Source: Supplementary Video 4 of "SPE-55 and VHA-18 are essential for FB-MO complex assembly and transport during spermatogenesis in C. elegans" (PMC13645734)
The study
The authors mutate genes, including spe-55, which encodes a casein-like kinase, and test how sperm are made, activated and used. C. elegans sperm have no flagellum; after activation they crawl with a single pseudopod.

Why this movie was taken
To follow sperm in their natural setting after mating. Males carrying a spe-55 mutation (the paper's default allele is the frameshift ibp107) supplied labelled sperm to feminized fog-2 worms; a companion movie shows sperm from control males. Green is GFP::NKB-2, a Na+/K+ ATPase subunit on the sperm plasma membrane. Red should be H2B::mCherry, a histone marking nuclei; it is named for the companion movie but not in this movie's own legend. Fluorescence is overlaid on a grey transmitted-light view of one worm in a single panel. No anatomical parts are labelled. The printed clock runs from 00:00 to 59:30, apparently minutes and seconds. Scale bar 50 µm.

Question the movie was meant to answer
Where are the mutant males' sperm within the recipient's reproductive tract, and do their positions change over time?

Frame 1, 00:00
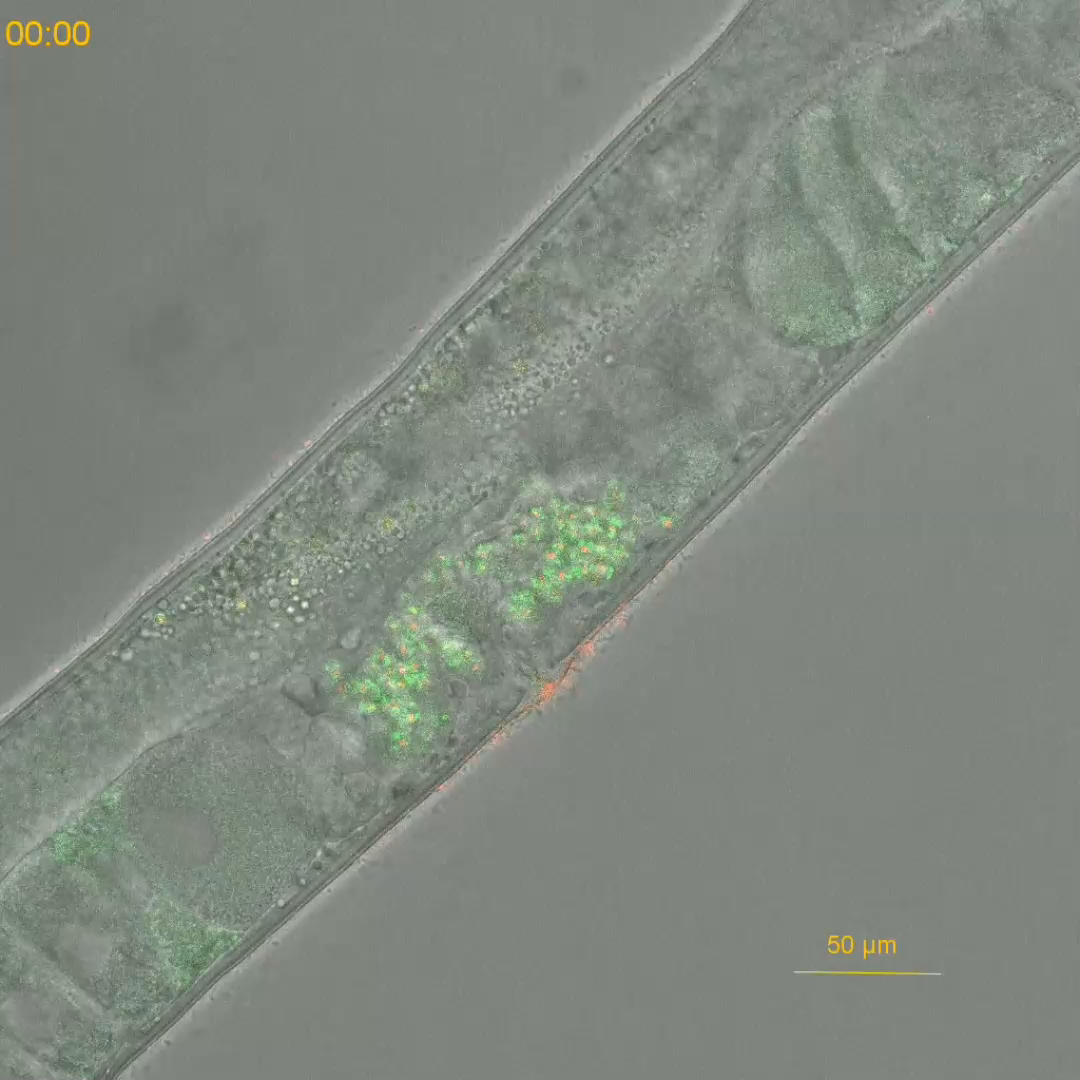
A mated *C. elegans* hermaphrodite tract is a tube with two arms: the vulva opens into a shared uterus, and each arm leads through a spermatheca to a row of oocytes. Fog-2 feminized worms make no sperm of their own, so every sperm must come from the male. In normal matings, ejaculated spermatids activate in the uterus, extend an MSP-based pseudopod and crawl, guided partly by oocyte-derived prostaglandins, to the spermathecae, where fertilization occurs. Sperm MSP also triggers oocyte maturation and ovulation. The experiment asks whether sperm from males lacking normal SPE-55 kinase can make that journey.

At the start, many sperm lie in two loose groups joined by a few scattered cells. GFP::NKB-2 outlines their membranes around compact nuclear spots, presumably H2B::mCherry. They probably occupy the uterus, on either side of the likely vulval region, where the body wall carries a bright patch that is not sperm. Large oocytes, one with a clear nucleus, sit beyond each end of the sperm mass; their fainter diffuse signal is probably background. The gaps between probably contain the spermathecae, with no comparable sperm cluster there in this plane. No shelled embryos are evident. One frame cannot show whether these sperm have pseudopods or can crawl.

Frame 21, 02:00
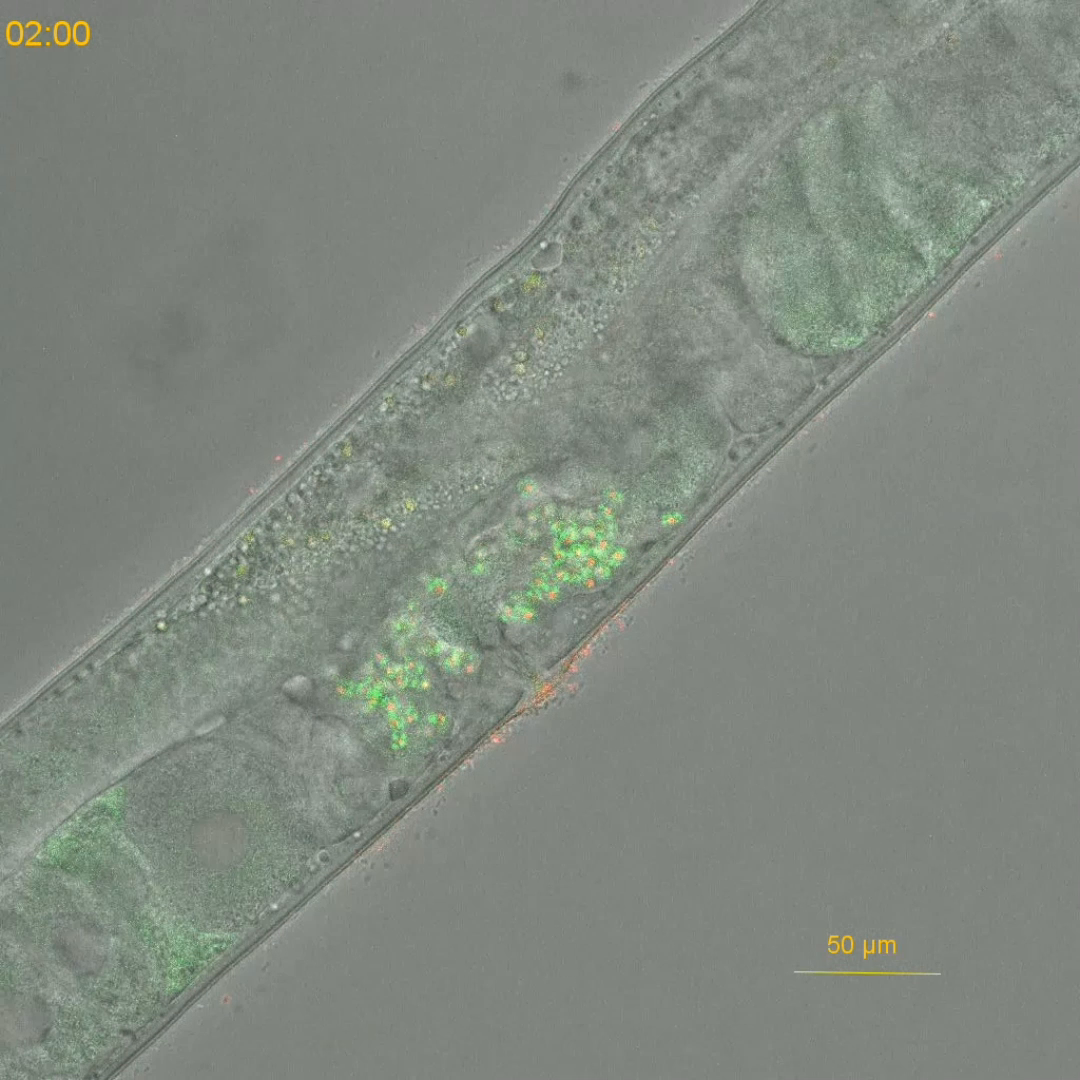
The mutant sperm stay in the uterus over these two minutes, with no net advance by either group toward an oocyte row. The clusters keep their places on either side of the vulval region, and the lone sperm beyond one group, near the body wall, shifts by less than a cell width. In normal matings, sperm crawl through the uterus at about 8.6 µm per minute [PMC3561059], so a directed group could have shifted noticeably by now. That fits weak or undirected motility, but two minutes is short, and neighbours within the clusters could be trading places without the group moving.

The nucleus of the first oocyte in the row beyond the other group moves about 14 µm across its cell, from the side nearer the next oocyte toward the centre. The next oocyte's nucleus and the cell boundary between them stay put, so a change of focus does not explain it. It is probably a real repositioning of the nucleus, and by itself it does not show maturation. No oocyte has ovulated. The slight thinning of the clusters need not mean that sperm have left, because the plane also changes. A cleft now visible beside the bright body-wall patch supports placing the vulva there.

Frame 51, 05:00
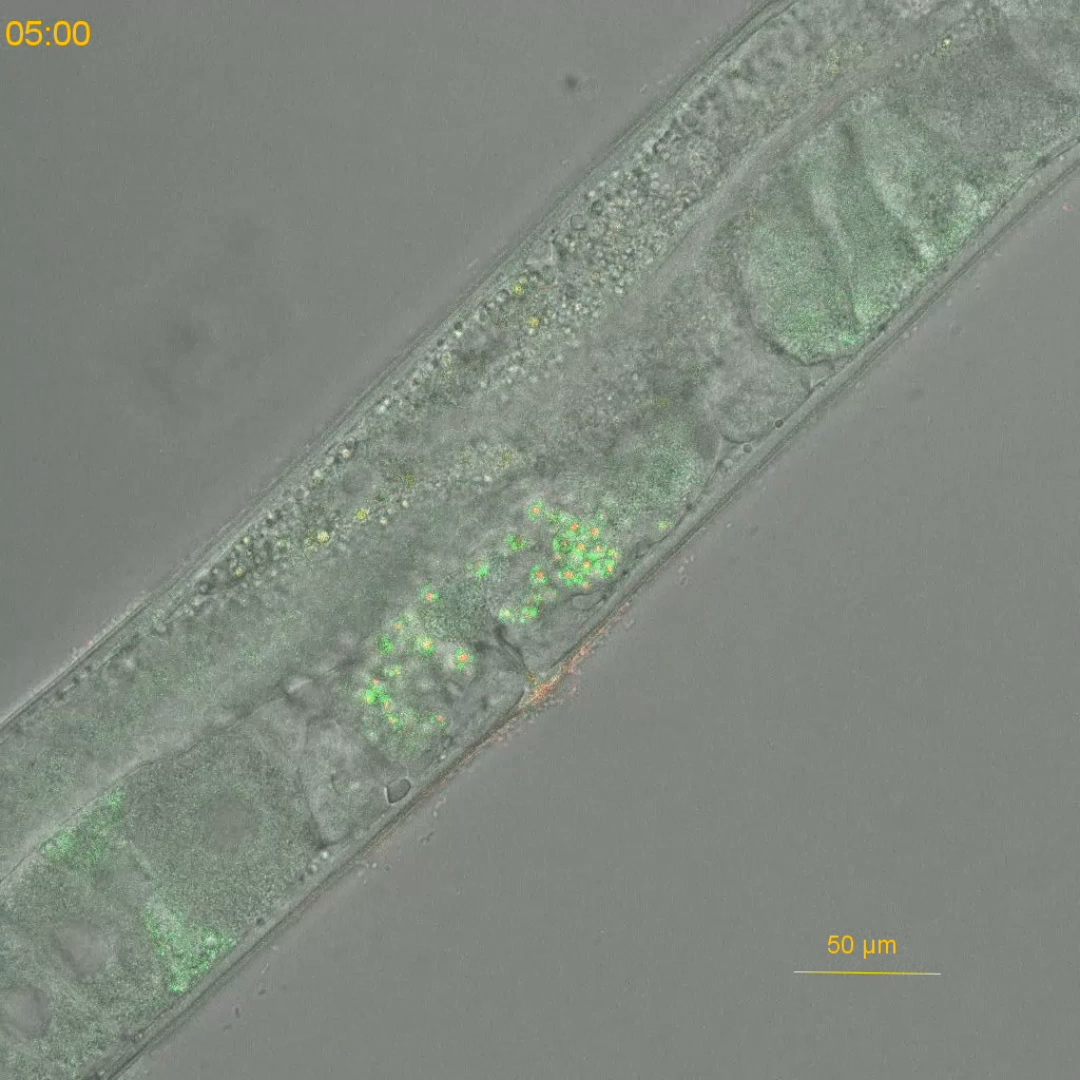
The mutant sperm remain in the uterus on both sides of the vulva, and neither group advances toward its oocyte row. Until about 04:00 the groups hold almost the same outline. Several sperm at the edges also stay put, including the lone one beyond one group, which makes extensive place-swapping there less likely, though the crowded centres cannot be followed cell by cell. Sperm that were crawling persistently should have shifted visibly in three minutes, so these are probably immobile or only jostling. Without resolved pseudopods, failed activation cannot be told from failed crawling or guidance.

The late thinning of both groups, and the dimming of the lone sperm, coincide with changes in the gut granules and oocyte outlines, so a focus shift explains them better than departure. This plane shows the vulval slit more clearly, supporting a uterine location. The moving oocyte nucleus settles near its cell's centre by 03:30 to 04:30, about 18 µm from where it lay at 00:00, while the neighbouring nucleus keeps its place. Its paler look at 05:00 comes with the focus shift. The oocytes remain in their rows, with no ovulation visible.

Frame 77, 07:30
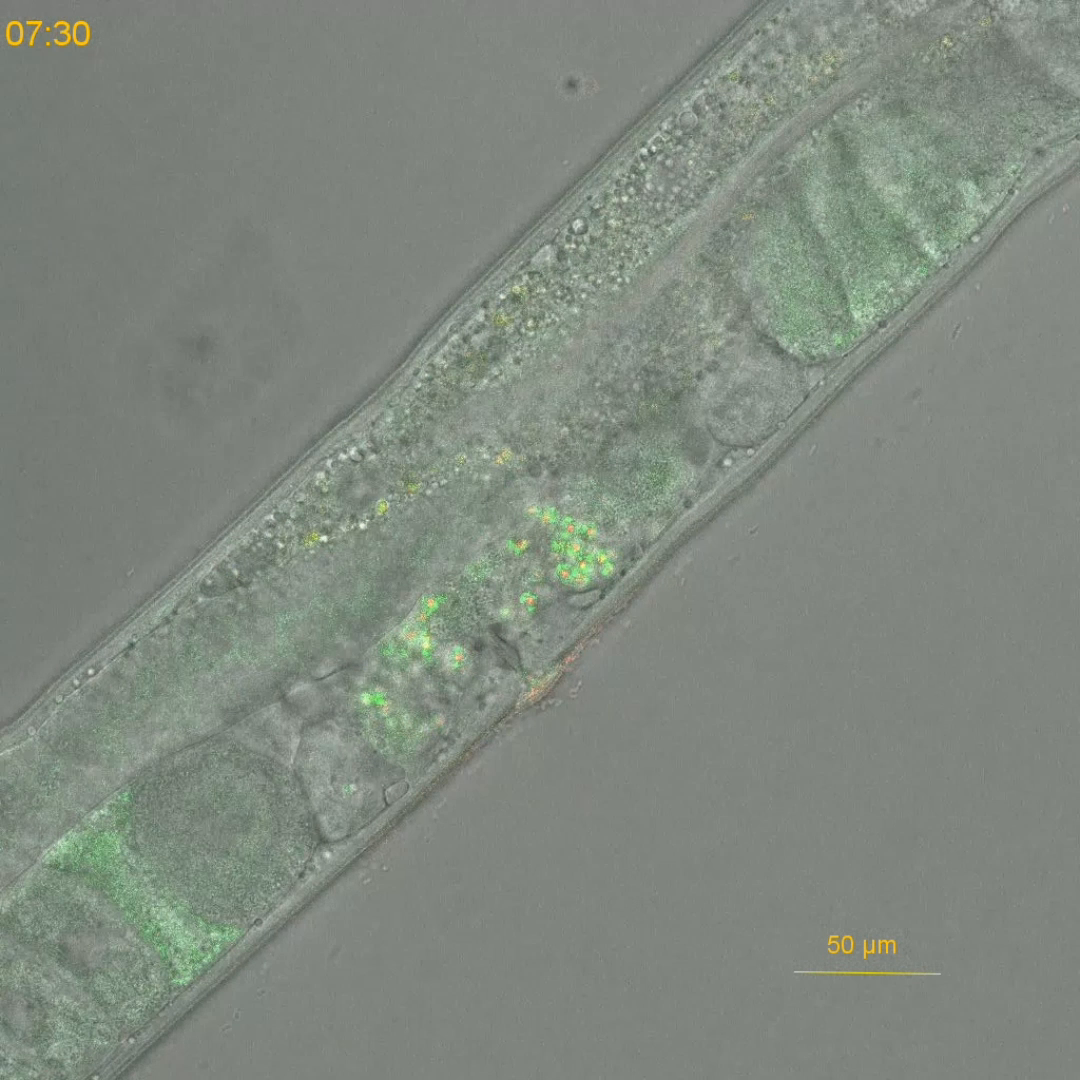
The mutant sperm still occupy the uterus on both sides of the vulva, and neither group has moved toward its oocytes. Both groups look fuller again from about 05:30 to 06:30, and the lone sperm brightens in its old position. This supports the earlier reading that thinning and dimming come from focus, and the same fading by 07:30 is no evidence of departure. The lone sperm's return to the same spot after minutes argues against sustained crawling, at least for that cell. In the gap beside the lower oocyte row, a faint GFP::NKB-2-like speck is visible by 07:00, but without a nuclear spot it cannot be called a migrating sperm.

The nearest oocyte in that row now looks rounder and its nucleus, visible near the cell's centre until about 06:30, is hard to find. Maturing oocytes round up and lose their nuclear envelope before ovulation, so MSP from these uterine sperm could be signalling to it. The concurrent focus shift, and the nucleus's own recent movement within the cell, leave this tentative. The oocyte has not ovulated.

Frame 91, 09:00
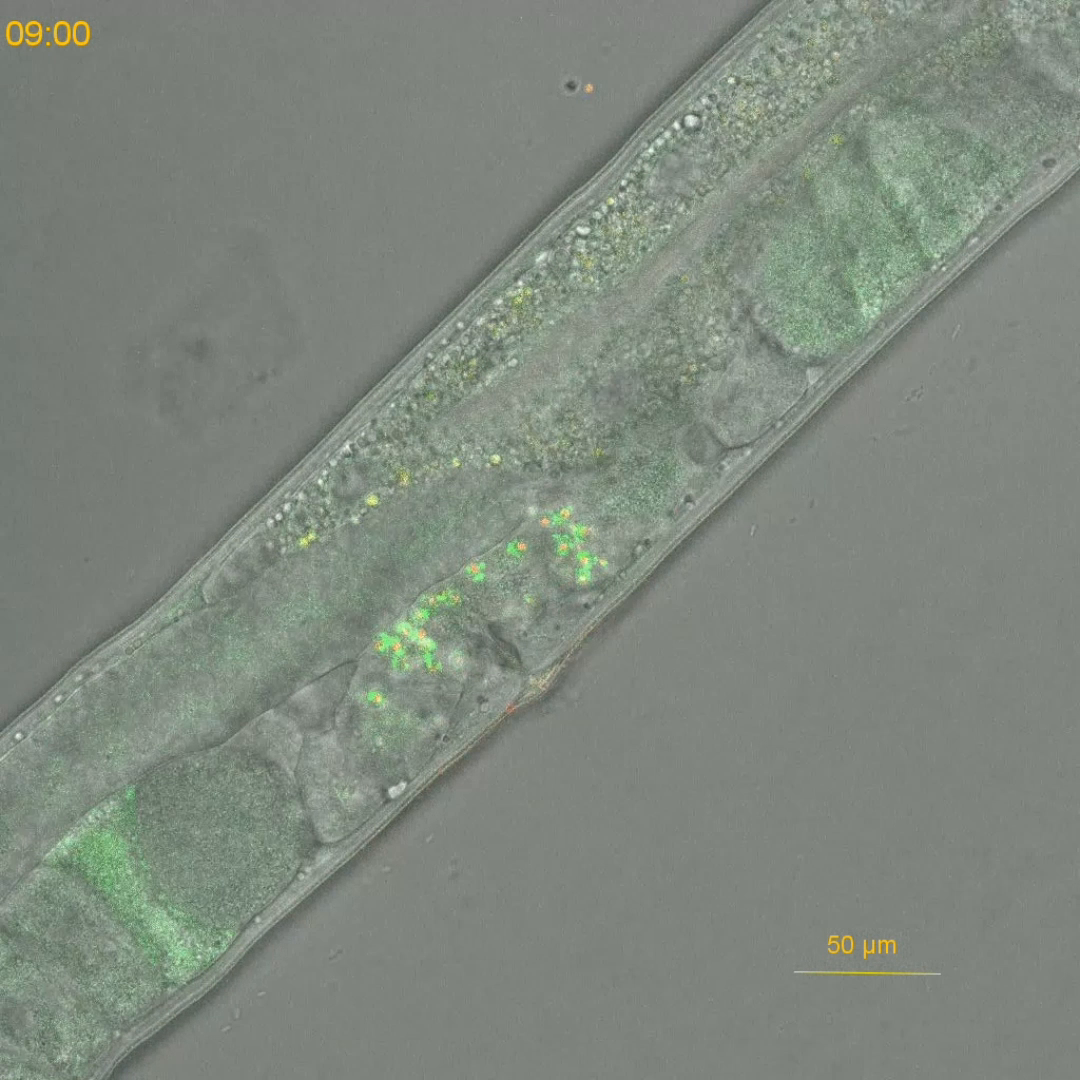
The mutant sperm remain in the uterus on both sides of the vulva, and the movie still shows no advance toward either oocyte row. Between 08:00 and 08:30 the groups appear to rearrange: one thins and a file of sperm appears along the uterine wall facing the gut. The gut granules and tissue outlines change in the same step, so this is probably a deeper or shallower layer of the same pool, showing that sperm fill the uterus in three dimensions. Some cells, including one in the bridge between the groups, keep their places across both planes. From 08:30 to 09:00, with focus nearly steady, the sperm hardly shift, which favours immobility or weak jostling over crawling.

The faint speck in the gap beside the lower oocyte row also stays put, still without a clear nucleus, which weakens the case for a migrating sperm. The rounded oocyte beyond it shows no clear nucleus in this plane, but the nuclei of the oocytes behind it are lost as well. The missing nucleus therefore says nothing new about maturation, and the oocyte has not ovulated.

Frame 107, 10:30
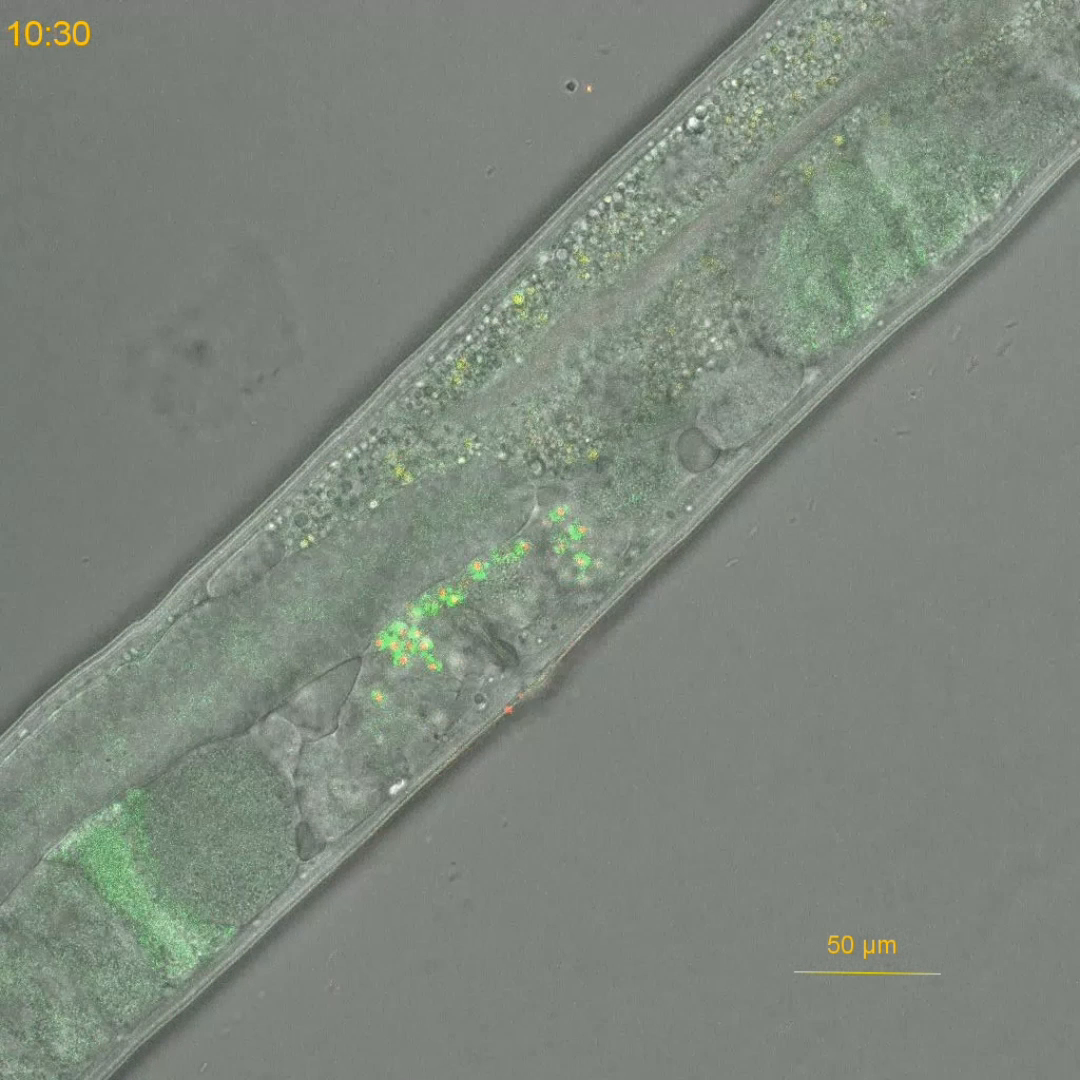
The mutant sperm still sit in the uterus around the vulva, and neither group has advanced toward its oocytes. At 10:00 the upper group looks full and the file along the gut-facing uterine wall is sparse; by 10:30 the file is back and that group is thin. The gut granules and the vulval cleft change along with them, so the focus is probably moving between layers of a largely stationary pool. Several sperm in the file, and an isolated sperm at the edge of the lower group, reappear close to their 09:00 positions, and persistent crawlers would not be expected to do that. The extra cells filling the file are probably better sampled at this depth, though some local shuffling is possible. The lone sperm beside the body wall ahead of the upper group is not visible at this depth.

The speck beside the lower oocyte row loses its sharpness in the same step and never shows a nuclear spot, so it gives no sign of a sperm arriving. The nuclei of the neighbouring oocytes are also out of view at 10:00 and 10:30, so the rounded oocyte's missing nucleus is not evidence of maturation. It has not ovulated.

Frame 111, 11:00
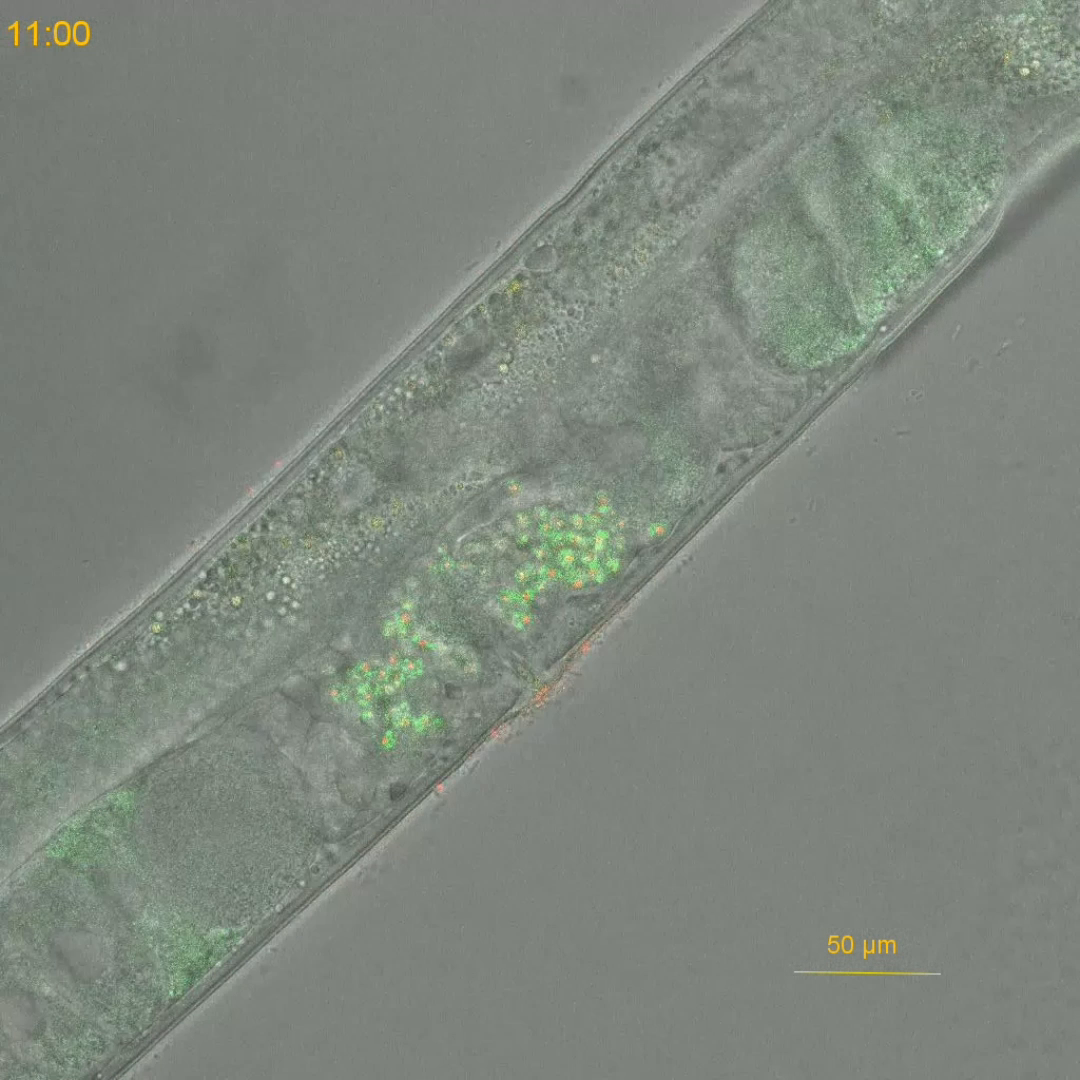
The mutant sperm still fill the uterus on both sides of the vulva, with no net advance toward either oocyte row. In 30 seconds the group toward the upper row goes from about five visible sperm to a dense cluster of 30 or more, and the file along the gut-facing wall disappears. Crawling could not gather so many cells so quickly. The gut and uterine outlines change completely in the same step, so this is another depth of the same pool, and the vulval slit is visible again between the groups.

The lone sperm beyond the upper group is in view again beside the body wall, within about a cell width of where it lay in the first minutes. If it is the same cell, it has gone nowhere in eleven minutes.

The first lower oocyte shows no nucleus, while its neighbour farther along the row shows a clear one at this depth. Either its nuclear envelope has broken down or the nucleus, which moved across the cell earlier, has now left this plane. It has not ovulated.

